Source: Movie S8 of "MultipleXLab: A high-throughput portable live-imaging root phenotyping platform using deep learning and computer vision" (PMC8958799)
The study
The authors build a motorized camera with a carousel holding up to 18 upright agar plates, and image-analysis software that finds Arabidopsis seeds, follows germination and measures root length.

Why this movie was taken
It illustrates time-lapse imaging combined with deep-learning segmentation. Seeds are on half-strength MS agar darkened with charcoal, lids off, imaged hourly in colour by reflected light; there is no fluorescent marker. The movie opens with two plates side by side, WT left and aux1 right, at 0 h, scale bar 1 cm. It ends on a close view labelled lax3aux1, clock 60 (no unit printed, probably hours), scale bar 1 mm; the clock may restart between sections. AUX1 and LAX3 are auxin influx carriers. The software draws a box around each seed and expands it with the root pixels it detects. Boxes are red, green or grey; the paper text does not explain the colours.

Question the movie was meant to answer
Can the software detect individual seeds and follow each root over time in the different genotypes, and how do germination and root growth compare?

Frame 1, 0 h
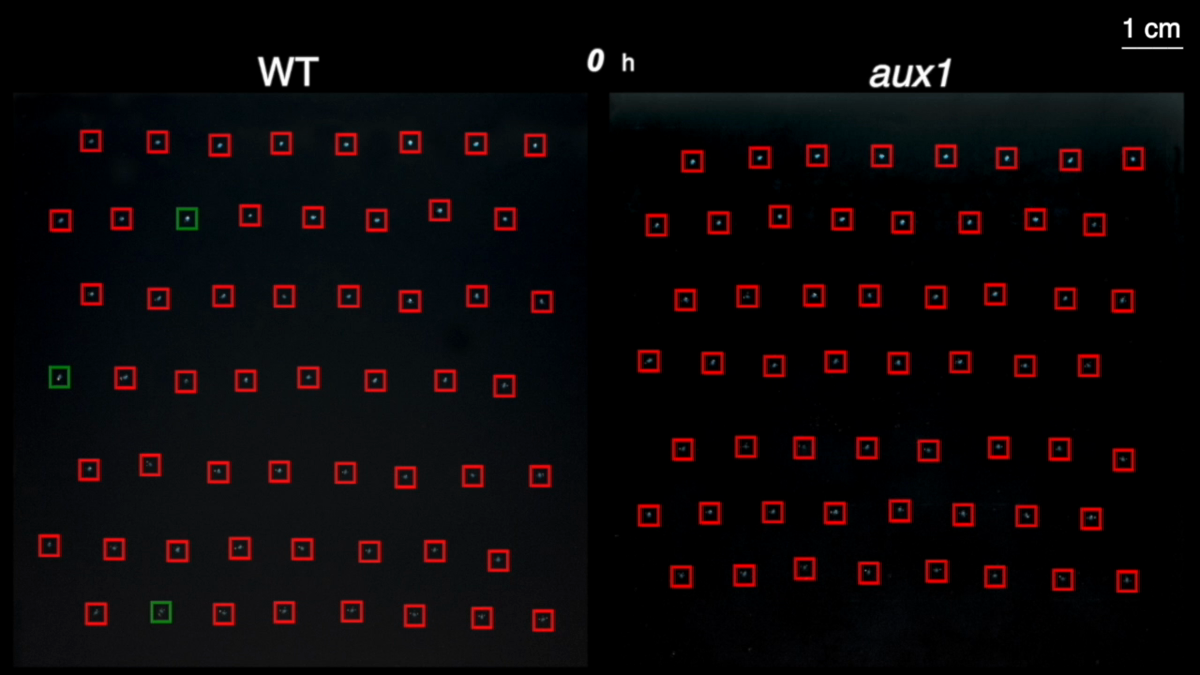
Each Arabidopsis seed holds a complete embryo inside a dead seed coat and a living endosperm layer. As a seed takes up water, its metabolism restarts; from other work, gibberellin signalling overcomes abscisic acid's block, the endosperm weakens, and cells at the base of the embryonic axis elongate, pushing the radicle out. Later growth depends on the root tip meristem supplying cells that then expand lengthwise.

Auxin helps set the rate and direction of that growth. AUX1 brings auxin into cells, and in the lateral root cap and epidermis it helps carry auxin back from the tip, so a tilted root can build the asymmetry that bends it downward. Known aux1 roots respond poorly to gravity, so on these upright plates direction may separate the genotypes more clearly than germination. LAX3 is best known for helping lateral roots emerge, so its loss may show little in young seedlings.

At 0 h, both populations appear ungerminated: 56 seeds per plate remain compact specks, with no radicle resolved in either genotype. At this scale, seed coat rupture or a radicle just emerging could go unseen. Three WT seeds carry a different box class, but nothing visible sets them apart as germinated.

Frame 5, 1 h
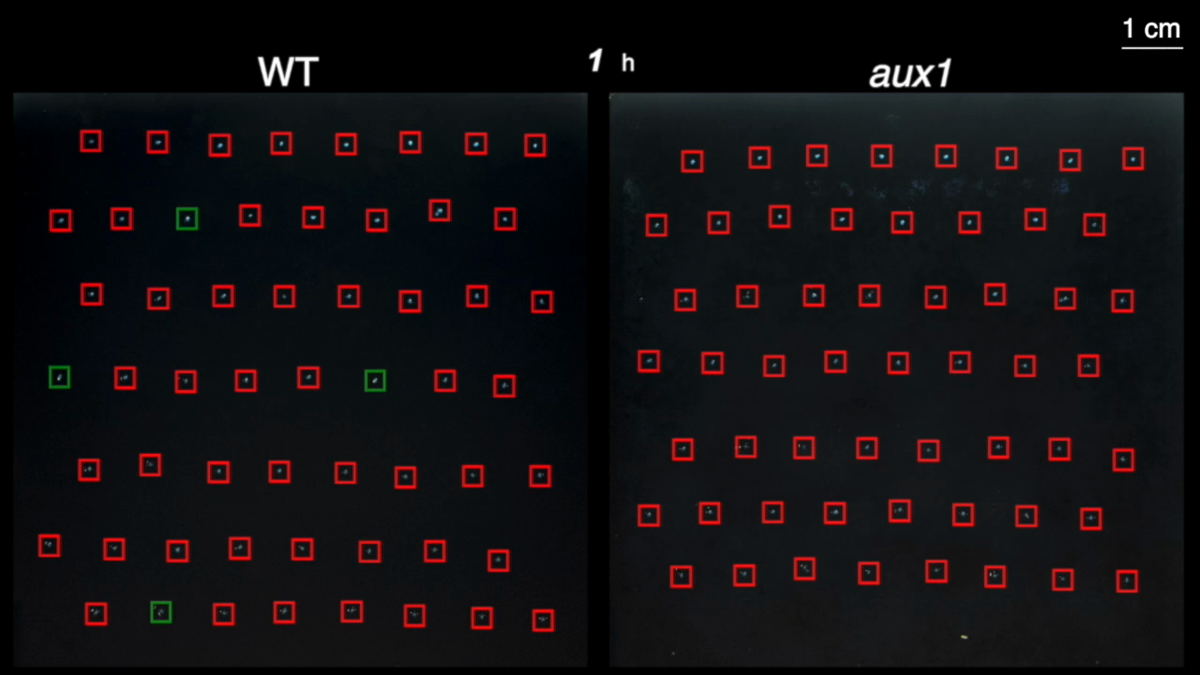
Seeds of both genotypes remain compact and in place after an hour, with no radicle resolved, so the frames show no germination. This fits the lag that follows water uptake in other seed studies: metabolism and cell wall loosening proceed inside while the outside barely changes. The embryos are probably somewhere in that phase, but their water content and internal growth cannot be seen here.

One more WT seed has moved into the less common box class, making four in WT and none in aux1. If that class marks germination, the first radicles may be breaking through below this resolution, but the seed itself shows no outgrowth, so a detection error is equally possible. Small differences in how the aux1 seeds look come with a brighter agar background and are not evidence of growth. A delay caused by losing AUX1 cannot be inferred yet.

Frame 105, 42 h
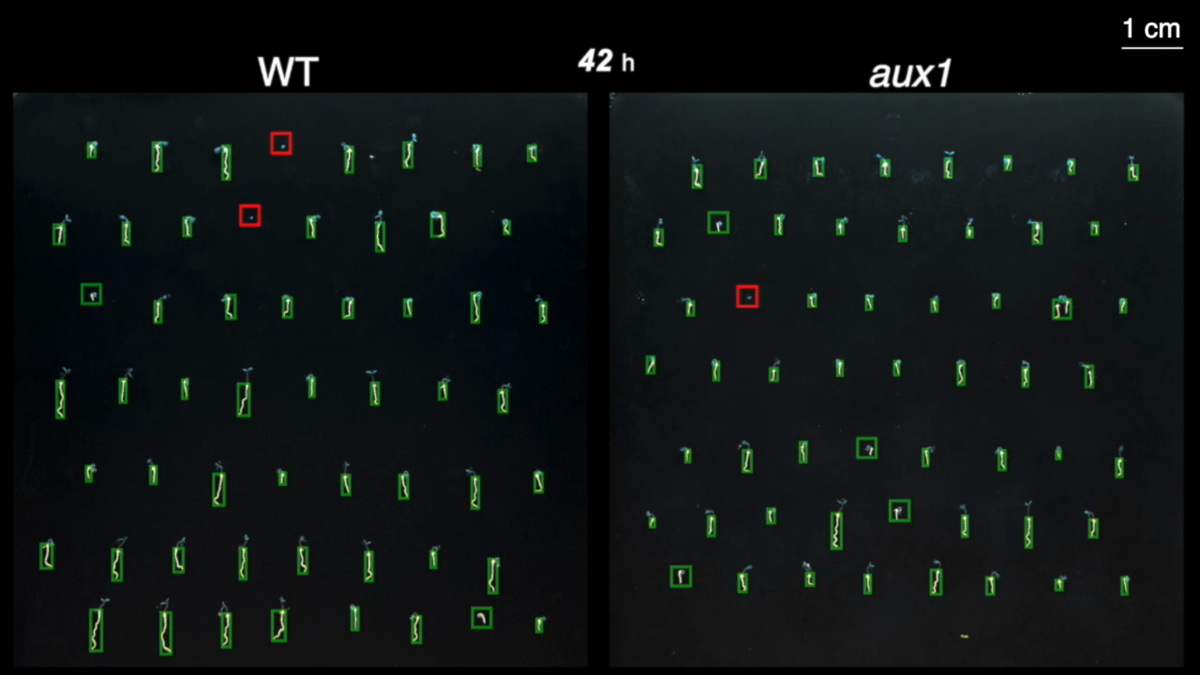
Nearly every embryo has now germinated and become a rooted seedling. Small radicles appear as seeds change box class, so that class usually marks germination. About 15 WT and 7 aux1 seeds have changed by 8 h, roughly 40 and 30 by 14 h, and 54 and 55 of 56 by 42 h, so losing AUX1 does not block germination. Two of the four WT seeds marked in the first hour lost the mark before regaining it at 7–9 h, while the other two became some of the first rooted seedlings; single early marks are therefore unreliable. Emergence this early suggests that seeds took up water before 0 h.

The early aux1 lag cannot be credited to AUX1. This WT plate reappears in the study's companion movie as the control for a different, developmental mutant group. The auxin group's own WT control had only about 3 of 62 seeds classed as germinated by 14 h and 52 by 42 h, slower than aux1 here.

Radicles first emerge slowly, then roots lengthen quickly from about 21 h, probably as meristem cells enter rapid elongation. The longest reach roughly 6–7 mm, with more long roots in WT, while pale shoots lift above them. Most aux1 roots still head downward, often wavily like WT, so the strong directional defect I expected is not apparent at this scale.

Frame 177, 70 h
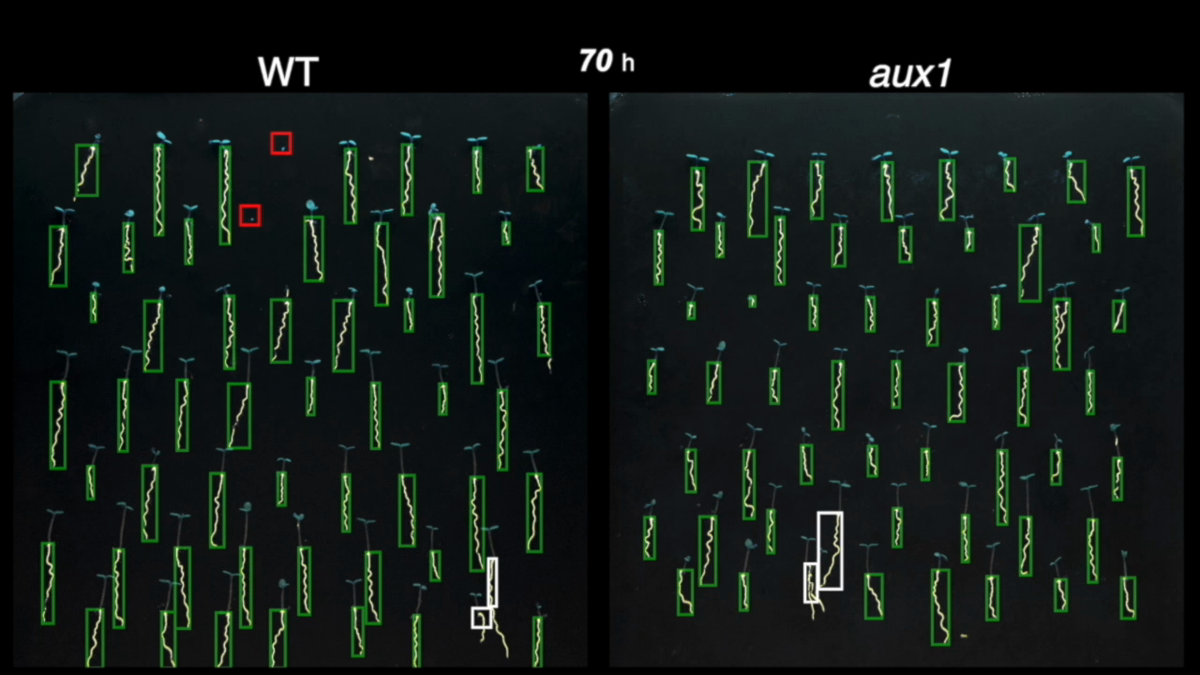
Root growth has become the main activity: meristems are probably supplying cells steadily to the elongation zone, where water uptake and wall loosening lengthen them. The longest WT roots now span about 16–17 mm, against 12–13 mm in aux1. Even among roots starting at similar lengths at 42 h, many WT roots advanced farther, so late germination alone may not explain the gap. Reduced auxin uptake could slow elongation, but WT plates themselves differ as much: the auxin group's WT control in the companion movie also reaches only about 12 mm by 70 h. The gap here is therefore not good evidence for a loss of growth in aux1.

The last aux1 seed germinated by about 56 h, while two WT seeds still have not. Hypocotyls have lengthened and cotyledons opened, probably allowing photosynthesis to replace dwindling seed reserves.

Roots of both genotypes wave, and they lean to either side about equally, mostly by only a few degrees and at most about 20–30°. Waving fits growth along an agar surface with gravity steering still working; a shared slant is not apparent. Most aux1 roots still descend, so this population retains more directional growth than expected. Roots outgrow the white boxes, probably after neighbours meet, so those boxes underestimate length.

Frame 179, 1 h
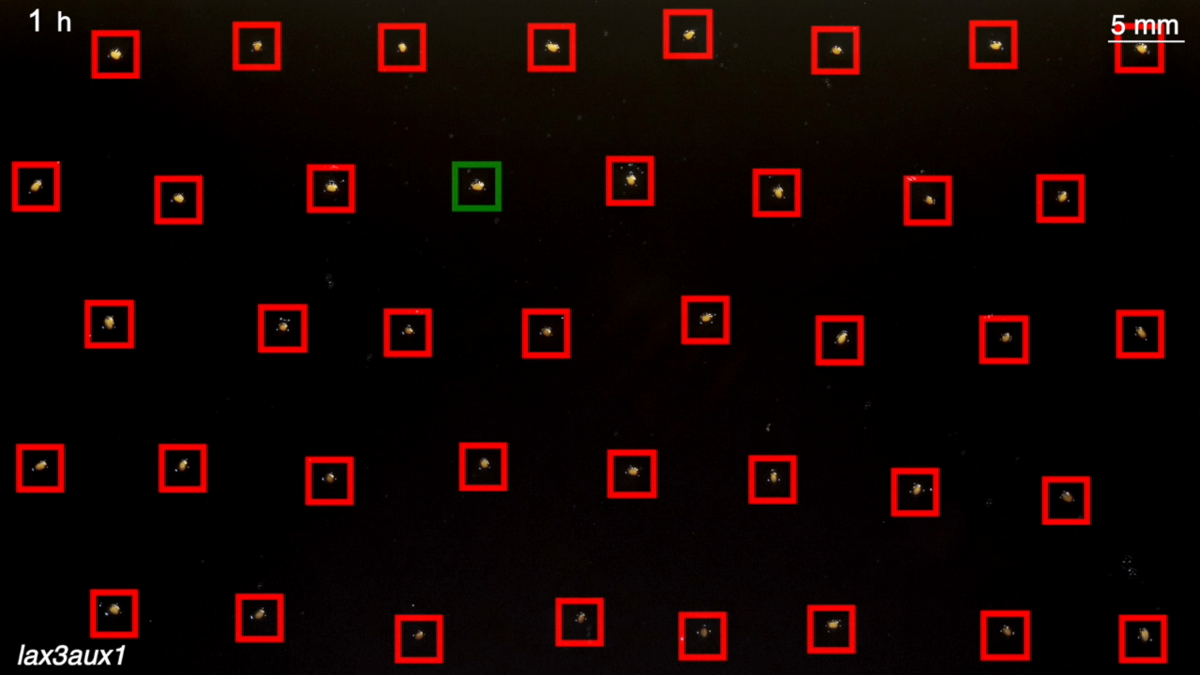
The movie now starts over with new plants, lax3aux1 seeds lacking both auxin influx carriers, so the return to seeds is not a reversal of growth. These embryos are still enclosed at 1 h: the 40 seeds remain compact and tan, with no clear radicle. Only one falls in the class that tracked germination in WT and aux1, and the bright points around it also surround its neighbours, so they are probably moisture or glints rather than a root tip.

Inside, the embryonic axes are probably building the turgor and wall loosening needed to break through the endosperm. Other work leaves the effect of losing auxin influx open: abscisic acid restrains axis growth partly by enhancing auxin signalling, yet aux1 null seeds germinated less than WT after a light pulse (PMC10856848). Germination could therefore be eased or delayed here. One seed in 40, against four of 56 WT and no aux1 at 1 h, is too few to separate the genotypes. LAX3's contribution will be hard to isolate without a lax3 single mutant.

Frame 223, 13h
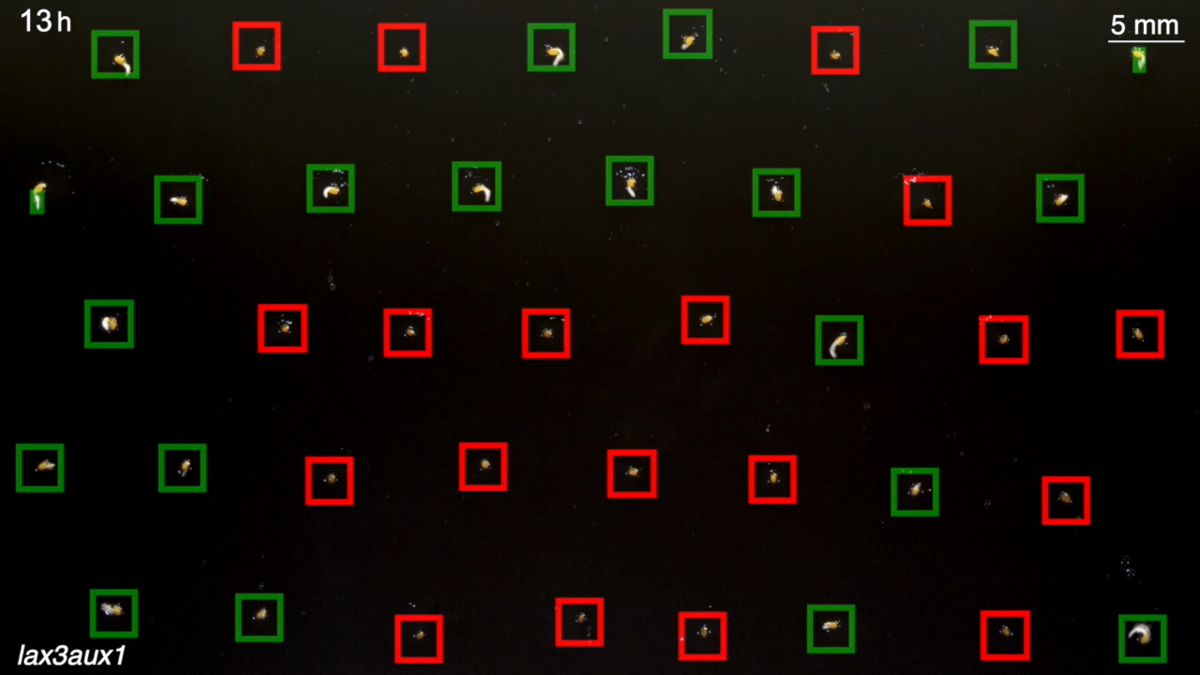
Radicles are now breaking out of the lax3aux1 seeds, so these embryos can overcome the endosperm's restraint without AUX1 or LAX3. The first clear pale outgrowth appears by about 9 h, more follow by 12 h, and the longest reach roughly 1.5 mm by 13 h. Such rapid early extension probably comes mainly from cells of the embryonic axis expanding as they take up water; in other work radicle cells divide only after germination is complete (PMC4810365).

By 13 h, 21 of 40 seeds are classed as germinated. That is similar to aux1 near this time (27 of 56) and far ahead of the auxin group's WT control in the companion movie (3 to 5 of 62), although the clocks may not share a starting point. Germination on this plate is concentrated in the upper rows, so local conditions may matter. Several radicles arch downward, including one that first pointed upward. That could be residual gravity response, but the folded embryo straightening or contact with the agar could do the same.

Some early-marked seeds reverted by 7 h and one visible radicle was initially missed, so the class is least reliable around emergence.

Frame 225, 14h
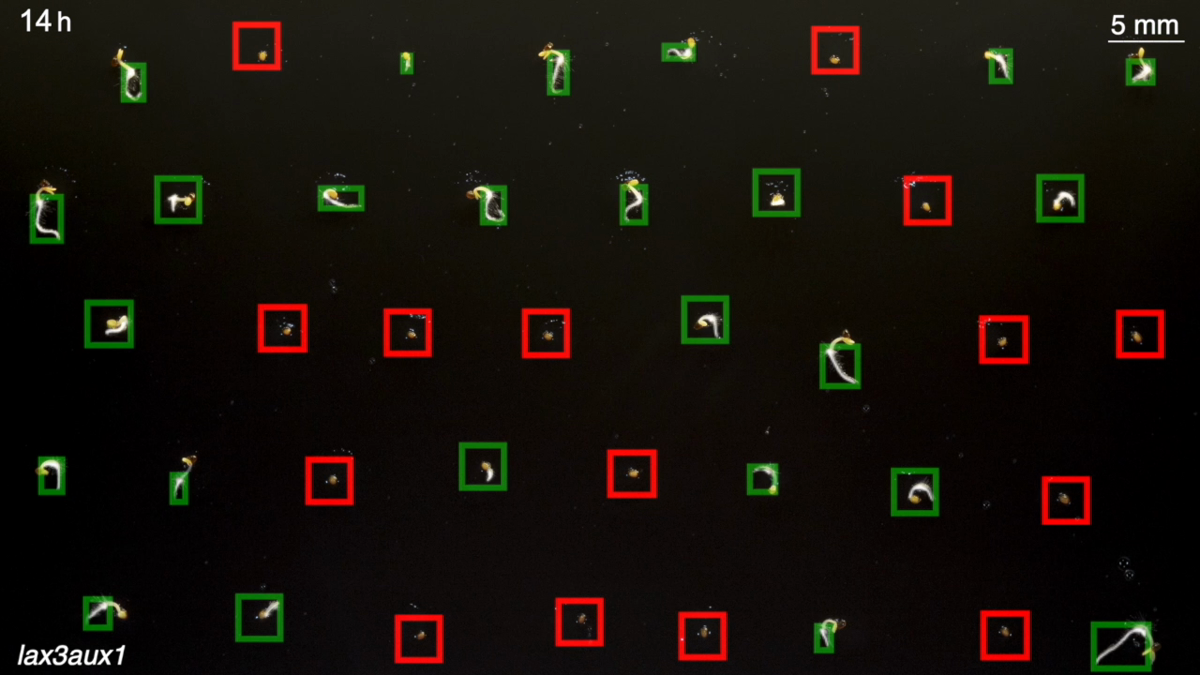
Many lax3aux1 embryos have become seedlings. Roots that were at most about 1.5 mm now reach 3.5–4 mm, pale yellow cotyledons and hypocotyls are slipping free of brown seed coats, and fuzzy root hairs line several roots. Root hair initiation therefore does not need AUX1 or LAX3, although AUX1-mediated supply of auxin is required for hairs to lengthen strongly in low phosphate (PMC5897496).

Two seeds that looked intact at 13 h now carry haired roots 2 mm or more long. Epidermal cells need hours to specify and extend hairs, so time has probably been skipped on this plate and the one-hour clock step should not be used as a growth rate.

Germinated seeds rise only from 21 to 25 of 40. The other 15 stay compact, through slow germination, deeper dormancy, poor viability or locally drier agar. Root direction is mixed: some bend down, while others run sideways or arch upward, as expected from weakened gravitropism, though roots sliding over the agar could look similar.

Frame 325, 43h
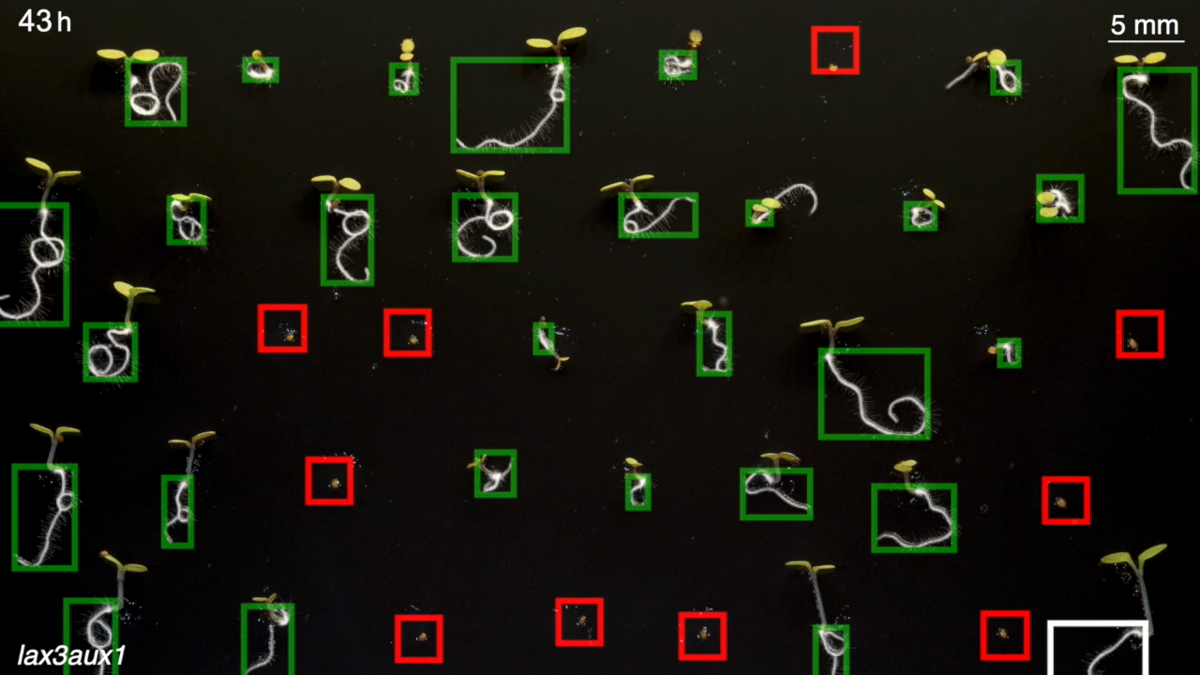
The lax3aux1 roots keep elongating, but many hold no stable direction, as expected when too little auxin returns from the root tip to drive gravity bending. Many close full loops. One that had descended turns sideways after about 28 h and then curls up and back, and another climbs past its own shoot. The longest trace roughly 13–14 mm, so meristem supply and cell expansion continue even where steering fails. Coiling probably reflects the tip's natural circling and friction against agar, uncorrected by gravity. The need for AUX1 in coiling depends on conditions: losing it suppresses the coiling of nitrate-starved roots on horizontal plates (PMC7288464).

Most shoots behave differently. Hypocotyls lift opened cotyledons upward, and two seedlings whose shoots hung down at 14–23 h right themselves by about 31 h, so gravity or light responses of the shoot survive losing both carriers. One small late seedling still hangs with its cotyledons below its root.

Five of the 15 seeds still intact at 14 h germinated between about 17 and 34 h, so those were slow rather than inviable; ten remain.

The roots look more disoriented than in aux1, but without lax3 alone, and on a different plate, LAX3's share remains unresolved.

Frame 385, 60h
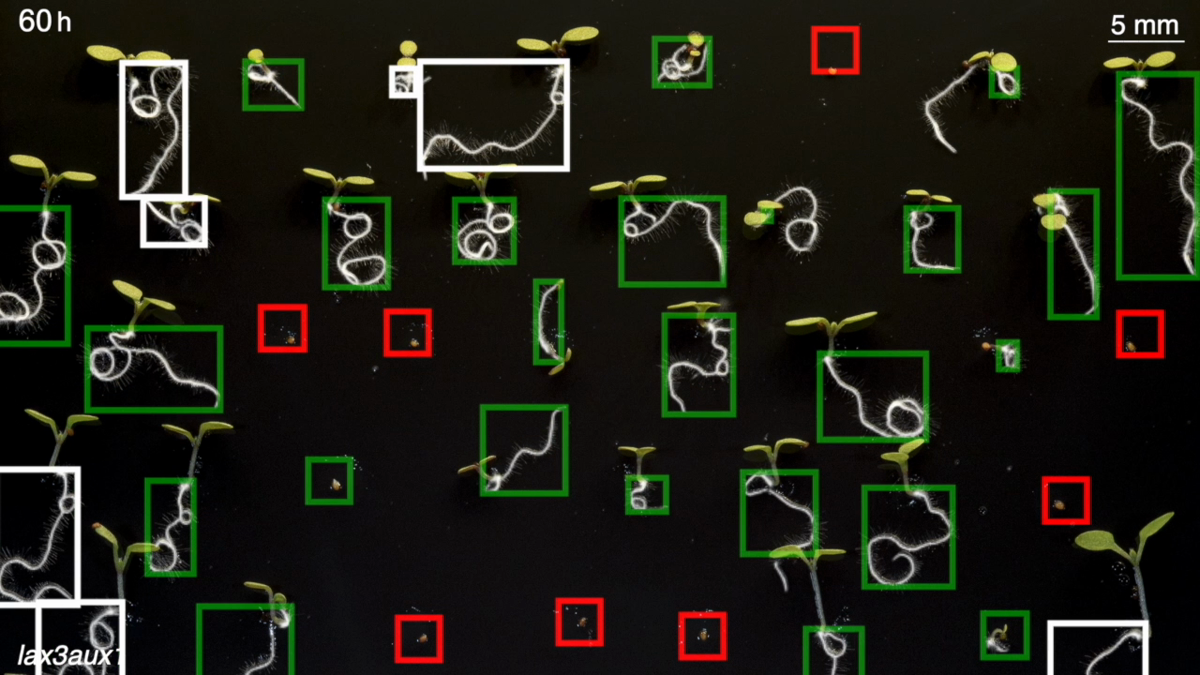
The lax3aux1 roots are now mixing curling with long directed runs. Some tips close further loops, and one turns upward, crosses back and completes its circle by 60 h. Others leave their coils: one runs sideways and slightly down, adding about 6 mm in 14 h, and at least four descend for many hours. Two climb instead. Some gravity steering may persist, since other LAX carriers remain and auxin can enter cells by diffusion, but agar friction or light could also straighten roots. Elongation near 0.4 mm/h means that meristem supply and cell expansion are still working.

Cotyledons widen, probably mostly by cell expansion, while the one small seedling with its shoot pointing down still hangs below its rising root, so shoot righting is not universal. No lateral roots are visible, so LAX3's best-known role is untested here.

Two more seeds are classed as germinated: one clearly becomes a seedling, the other shows only a tiny pale point.

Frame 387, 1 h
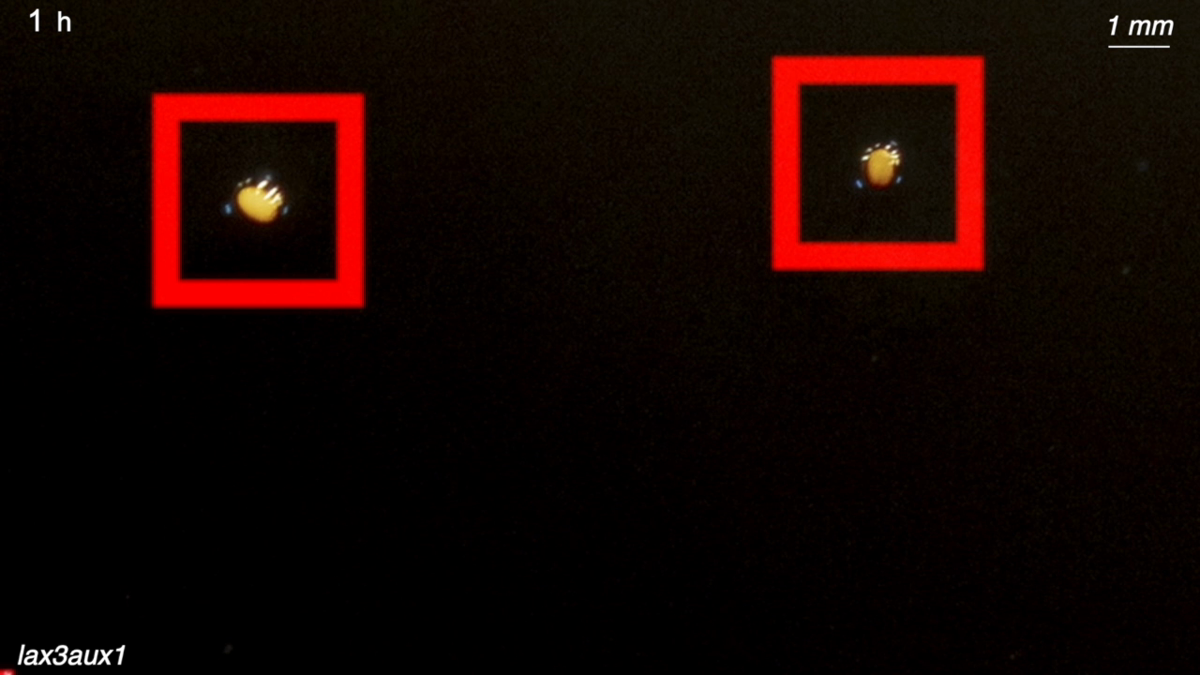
These two lax3aux1 embryos are back at the enclosed stage because the movie has restarted in close view; the earlier seedlings have not regressed. They are the first two seeds of the top row of the plate just shown, with the same spacing, outlines and pattern of glints, so they are a closer look at known plants and not independent evidence.

Each seed is smooth, plump and tan, with no break in the coat and no pale radicle tip, and both sit in the class that marked ungerminated seeds. Roughly 0.6–0.75 mm long by the scale bar, they are probably already hydrated, since dry Arabidopsis seeds are usually nearer 0.5 mm. The bars in the wide and close views disagree by about a tenth, so sizes are approximate.

Inside, the embryonic axis is probably generating growth force while the living endosperm still resists it, but neither process can be seen. Both seeds carry similar bright points along their upper side, as expected from lamps reflecting off a wet surface, which supports the earlier reading of such points as glints.

